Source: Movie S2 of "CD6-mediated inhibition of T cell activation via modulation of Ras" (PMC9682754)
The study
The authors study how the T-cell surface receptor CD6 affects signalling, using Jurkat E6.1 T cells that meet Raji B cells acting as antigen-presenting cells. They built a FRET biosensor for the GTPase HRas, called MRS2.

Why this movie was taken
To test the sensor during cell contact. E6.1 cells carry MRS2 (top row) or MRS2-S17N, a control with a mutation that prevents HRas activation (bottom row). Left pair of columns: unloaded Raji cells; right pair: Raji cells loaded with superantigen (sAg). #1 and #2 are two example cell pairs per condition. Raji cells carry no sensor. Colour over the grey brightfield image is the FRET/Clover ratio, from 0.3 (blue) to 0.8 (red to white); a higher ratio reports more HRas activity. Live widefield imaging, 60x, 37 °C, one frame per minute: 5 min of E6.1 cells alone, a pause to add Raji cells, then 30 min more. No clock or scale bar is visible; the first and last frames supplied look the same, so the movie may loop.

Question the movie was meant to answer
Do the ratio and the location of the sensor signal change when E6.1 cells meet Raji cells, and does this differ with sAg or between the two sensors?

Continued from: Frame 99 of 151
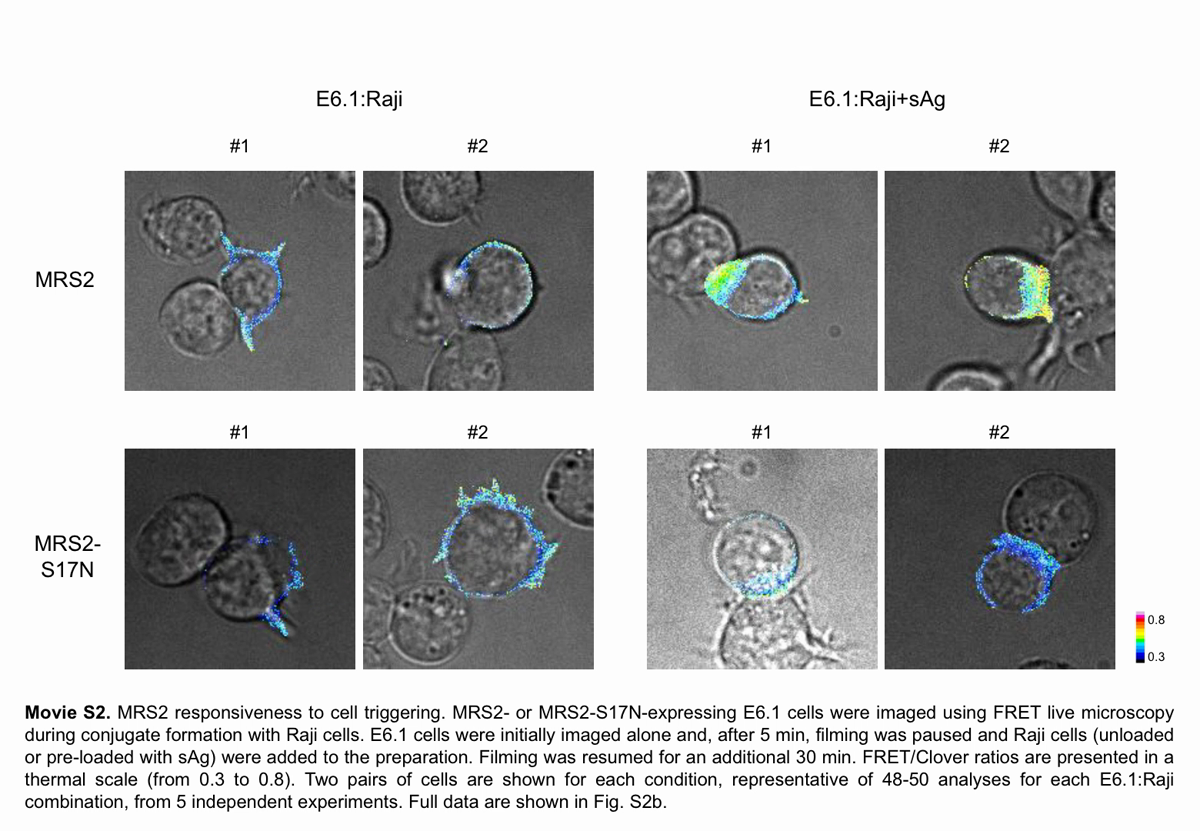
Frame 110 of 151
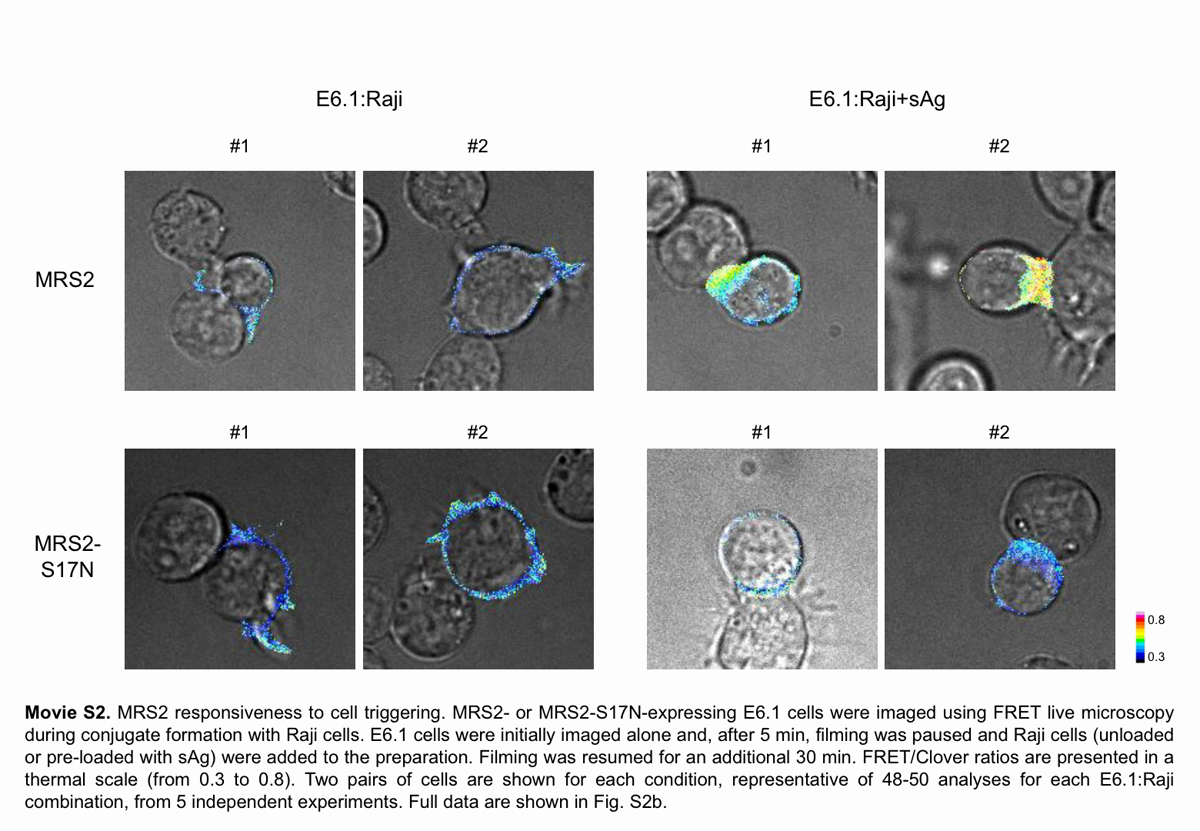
The second sAg MRS2 cell now shows HRas activity across its whole synaptic band, not just along the Raji-facing edge. For most of the interval the rear of the band stays lower. Then, within one imaging step, most of the band reaches middle-to-high ratios, about 0.6, while the cell narrows behind it. Stronger receptor-driven GTP loading, or active HRas diffusing rearward faster than GAPs switch it off, could explain this. A tilting contact could also erase the front-to-rear difference, but the rear rises by more than the slope seen in the S17N band.

The first sAg MRS2 cell briefly raises its cap's ratio, then compresses it into a smaller wedge at middle ratios with high flecks, and loses its opposite process. A low-ratio patch of sensor appears inside its outline, away from the cap. Activity thus survives while the sensor-rich contact shrinks. The second S17N sAg cell bulges its contact band toward its partner but stays low, and keeps its own weak front-to-rear slope, so thicker membrane alone does not reproduce the rise.

Without sAg, the first MRS2 cell stretches between its neighbours, redirects a process outward and rounds up again. The second extends a lasting process away from its lower neighbour. Both stay mostly low, consistent with probing without sustained triggering.

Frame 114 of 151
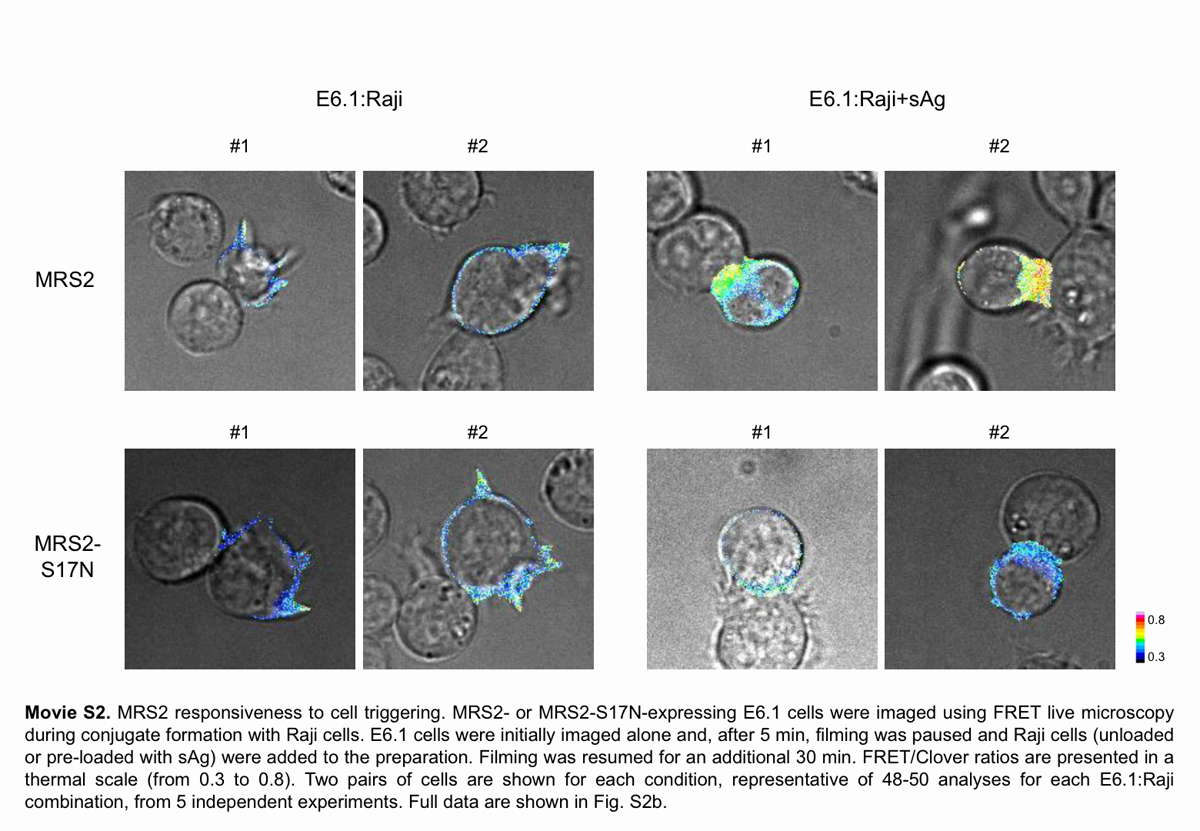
The superantigen synapses keep HRas active through another round of membrane remodelling. The second sAg MRS2 cell holds middle-to-high ratios across its contact band, so the earlier spread to the rear was not a one-image flicker, although a persistent tilt could still contribute. The first keeps a middle-ratio cap. The patch of sensor inside its outline, which appeared in the last interval, now joins the cap as a branched strand between two rounded areas of the cell body, at low-to-middle ratios. This may be a surface furrow or an internal pool; widefield imaging cannot separate them. From other work, HRas cycles through the Golgi [PMC3762125], so an internal pool is plausible.

The second S17N sAg cell keeps its contact cap low.

Without sAg, remodelling is larger but less organised. Within one imaging step, the first MRS2 cell loses the process along its lower neighbour and raises spikes elsewhere, while the second merges its forked process into one taper. The second S17N cell gathers ruffles into large folds partly beside its neighbour and sprouts spikes with raised tips, so protrusive activity again does not require HRas activation of the sensor.

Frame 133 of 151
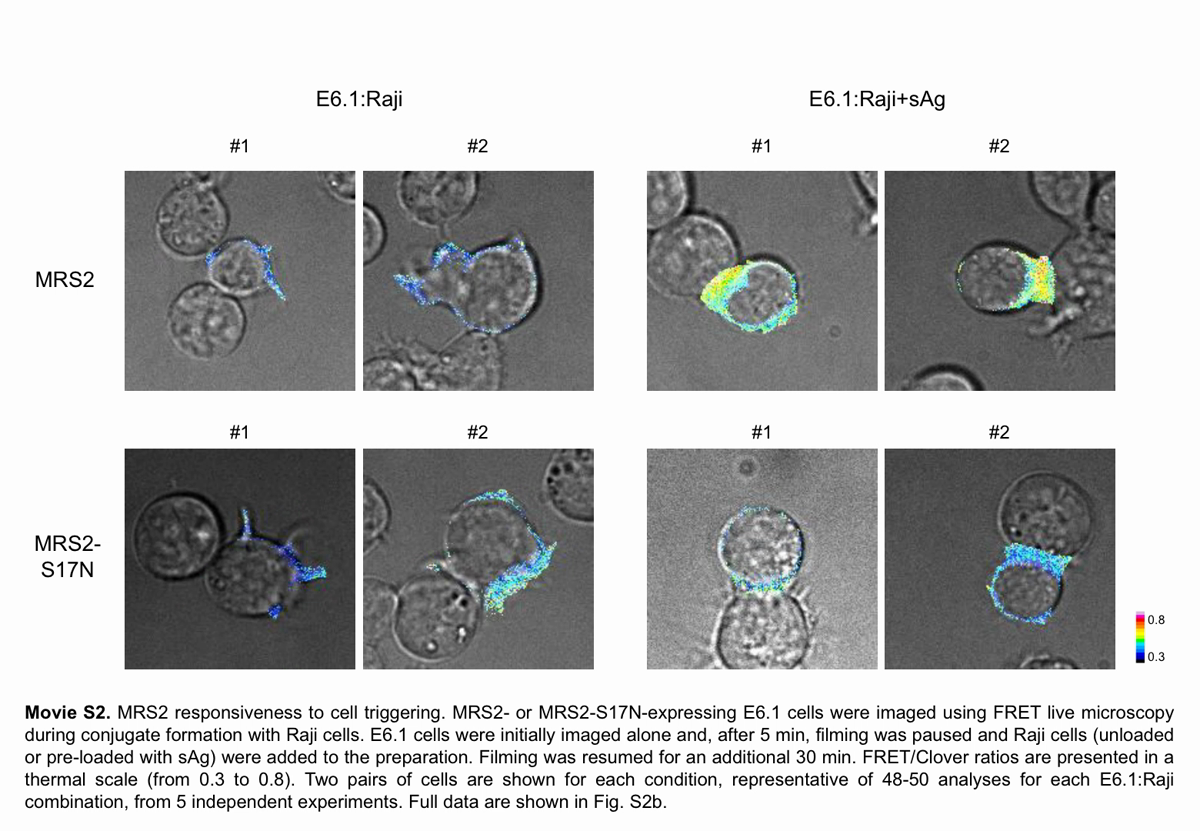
The superantigen synapses are sustaining HRas activity while its distribution within each contact shifts. The second MRS2 cell keeps its whole band high, near 0.6, for about three more minutes. Over the last two images the band's typical ratio eases to about 0.55 and its rear falls again. GAPs outpacing GTP loading could lower it, as could a change in tilt; the S17N band keeps a Raji-side-to-rear slope throughout, so the slope itself is not evidence of local switching-off. The first MRS2 cell extends an opposite process, then widens its cap along the Raji cell as ratios there, and around its rim, rise. Its two rounded areas resolve into one body and the signal between them disappears within a few images, which either an unfolding furrow or a pool leaving focus could produce.

The second S17N sAg cell broadens its contact band, low-to-middle on the Raji side. Without sAg, the second S17N cell smooths its rim, then abruptly raises a broad fold with many middle ratios, near 0.47 overall. It stays raised, near 0.44, as the fold breaks into spikes and regathers beside its Raji neighbour, so elevated background is not confined to tips.

Without sAg, the first MRS2 cell wedges between its neighbours and then withdraws. The second becomes smooth, then abruptly throws out a forked, low-ratio protrusion on its opposite side, so vigorous membrane extension still does not raise HRas activity.

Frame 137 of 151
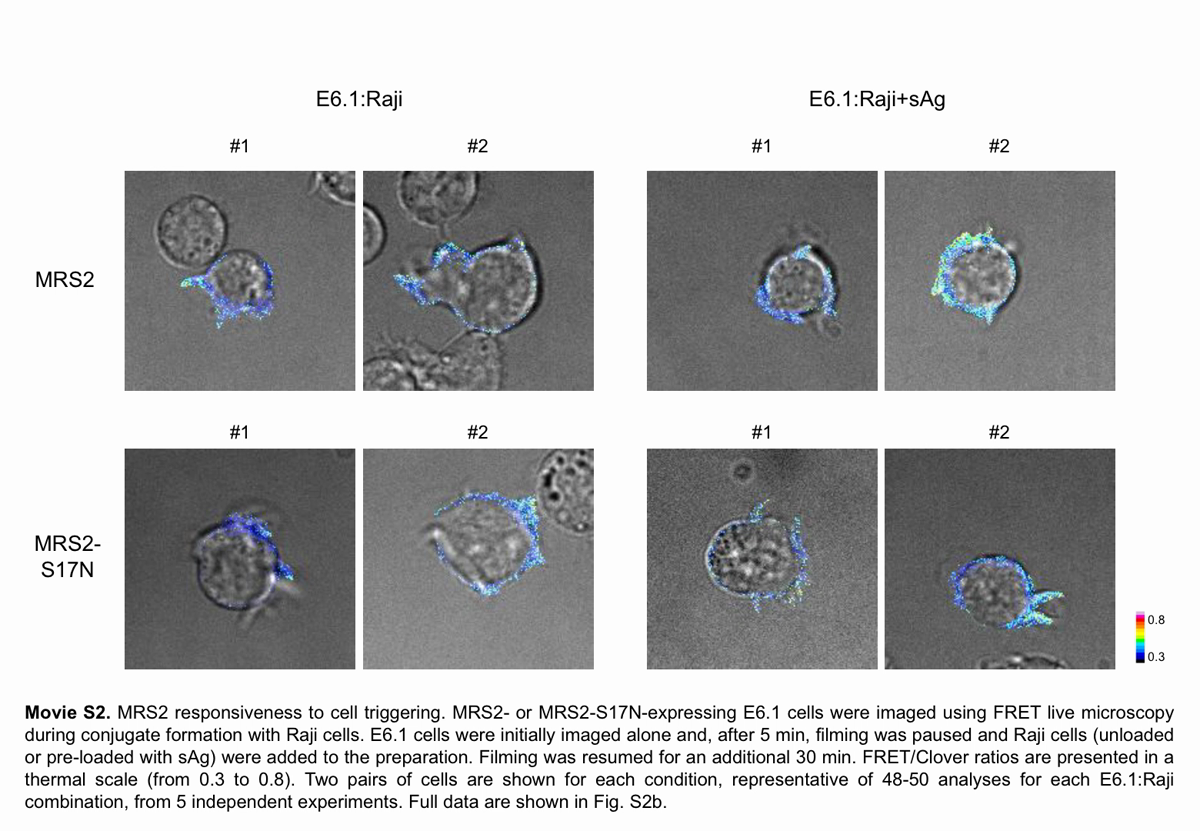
The T cells are shown at rest again, before Raji cells were added, so the synapses have not dissolved. Partners vanish together from separate recordings and the T cells reappear in their early shapes, as a replay would produce. Only the second unloaded MRS2 cell still shows its late state.

This puts rest and outcome side by side. At rest, the first sAg MRS2 cell carries low-ratio ruffles around its edge, near 0.37, and the second has low-to-middle, scattered ones, near 0.41. After superantigen contact they ended near 0.50 and 0.55, with the highest values concentrated against the Raji cell. The second S17N sAg cell goes from a forked protrusion to a contact band but moves only from about 0.38 to 0.41, no more than resting cells can vary. Receptor-driven GTP loading therefore best explains the rise, with actin remodelling probably focusing both sensors.

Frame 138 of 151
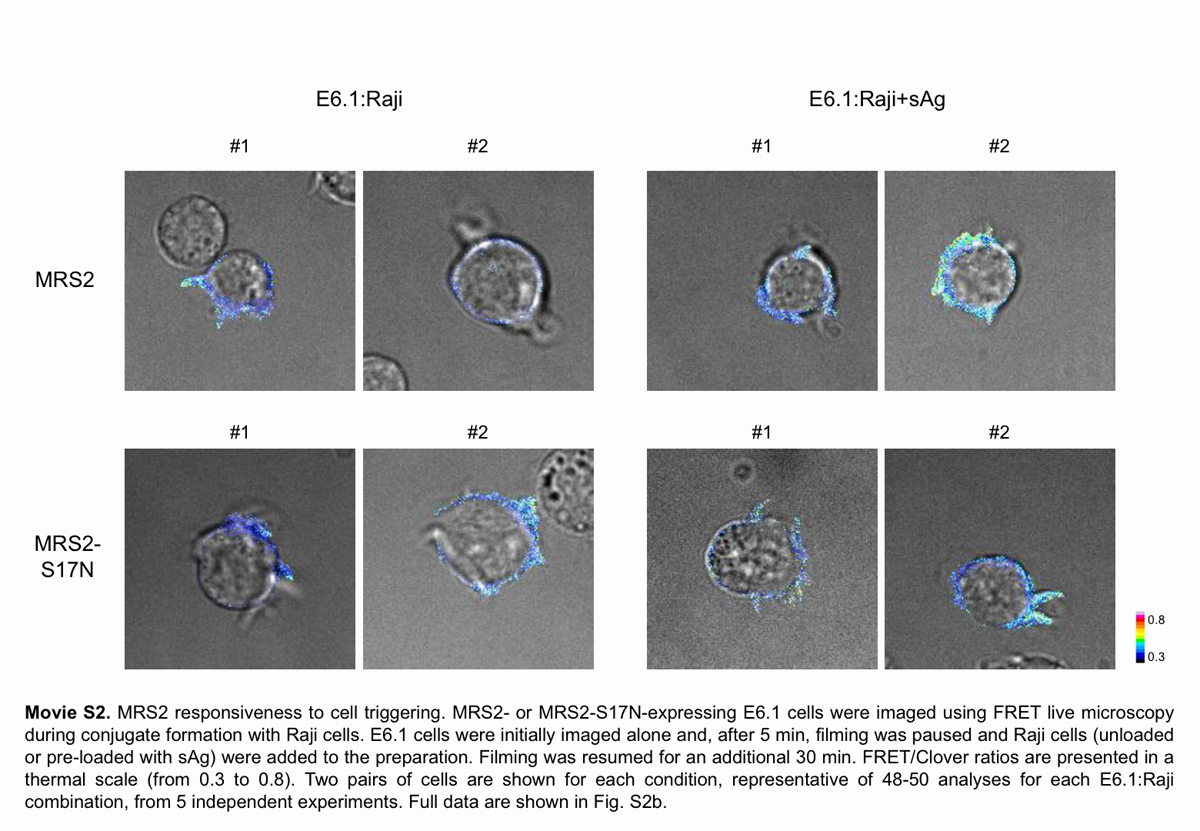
The second unloaded MRS2 cell now also returns to its state before Raji addition, completing the replay, so its sudden rounding is not a real retraction. At rest, this cell is nearly round, with a thin, even, low-ratio sensor rim. At the end of the recording it had sensor-free neighbours, a fine strand toward the lower one and a forked protrusion thick with sensor, yet its ratio was still mostly low, with scattered low-to-middle flecks. Actin-driven extension probably folded more HRas-bearing membrane into the fork without adding much GTP loading. Because this cell alternated between smooth and ruffled throughout, Raji contact need not have caused the final shape.

The other cells are unchanged. The second unloaded S17N cell, also shown at rest, already gathers folds beside a sensor-free neighbour at low-to-middle ratios. Focusing toward a neighbour can therefore precede Raji addition, which further weakens sensor location as evidence of triggering.

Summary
Superantigen links MHC class II on Raji cells to the T-cell receptor. From other work, receptor signalling then loads HRas with GTP through exchange factors, while GAPs switch it off [PMC3762125]. Times count one minute per image (three to five movie frames each) and exclude the pause; ratios are read from the colour scale and are approximate.

For the first five images (frames 1–18), T cells ruffled spontaneously, mostly at low ratios. Raji cells were present by frame 19. In the sAg set, the first MRS2 cell gathered sensor at its contact by about 7 min (frame 27). Its ratio rose from 0.41 to 0.48 at 8 min (frame 31), dipped to 0.44 at 10 min (frame 38), then stayed near 0.46–0.56. The second, higher at rest, peaked at 14–15 min (frames 54–57), fell, recovered by 21 min (frame 80), formed a compact band by 25–26 min (frames 95–99) and was highest, near 0.6, at 29–33 min (frames 110–125). S17N cells also built contact bands but stayed mostly low. Without sAg, cells kept probing and focused only transiently. The replay begins near frame 137.

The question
Partly answered; the examples agree, but there are only two pairs per condition. With sAg, both MRS2 cells concentrate sensor against the Raji cell and reach middle-to-high ratios there (frames 54, 72, 99, 110), compared with about 0.37 and 0.41 in frame 1. The second cell's raised, variable ratio before contact (frames 16, 23–27) makes its response less clean. Without sAg, MRS2 cells touch neighbours but stay near 0.35–0.40, with unstable sensor location (frames 27, 57, 99). S17N cells with sAg gather sensor at contacts and reach at most about 0.45 (frames 38, 99, 133). The ratio therefore separates the conditions better than location does. Small late rises should be discounted: unstimulated cells in the paper's Movie S1 drift upward by up to about 0.05 with either sensor, and one S17N cell without sAg reached 0.47 (frame 125). The movie cannot give response frequency or effect size.

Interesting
1. S17N sensor gathers at sAg contacts while staying low (frames 57, 99). Folded membrane may carry HRas there regardless of its activation, although S17N may also bind exchange factors. I am confident of the gathering, not the cause. Co-imaging a neutral membrane marker and inhibiting actin would help.

2. The ratio is higher beside the Raji cell than behind it in MRS2 bands, but also in the second S17N band (about 0.41 to 0.36 at frame 99, and similar from frame 80 to 133). Such a slope therefore does not by itself show activation at the synapse and switching-off further back; thickness, tilt or background probably contribute. The rise of the whole MRS2 band by frame 110 is larger than this slope. Three-dimensional imaging of both sensors, with GAP knockdown, would separate the causes.

3. The two sAg MRS2 contacts differ in shape, one compact and one repeatedly reshaped until about frame 95, yet their ratios swing about equally from minute to minute. In the first cell, cap and free rim rise and fall together. The swings may thus be whole-cell changes in HRas activity, or focus, rather than changes in synapse stability. This is tentative; imaging calcium and a ratio control that ignores HRas in the same cells would test it.

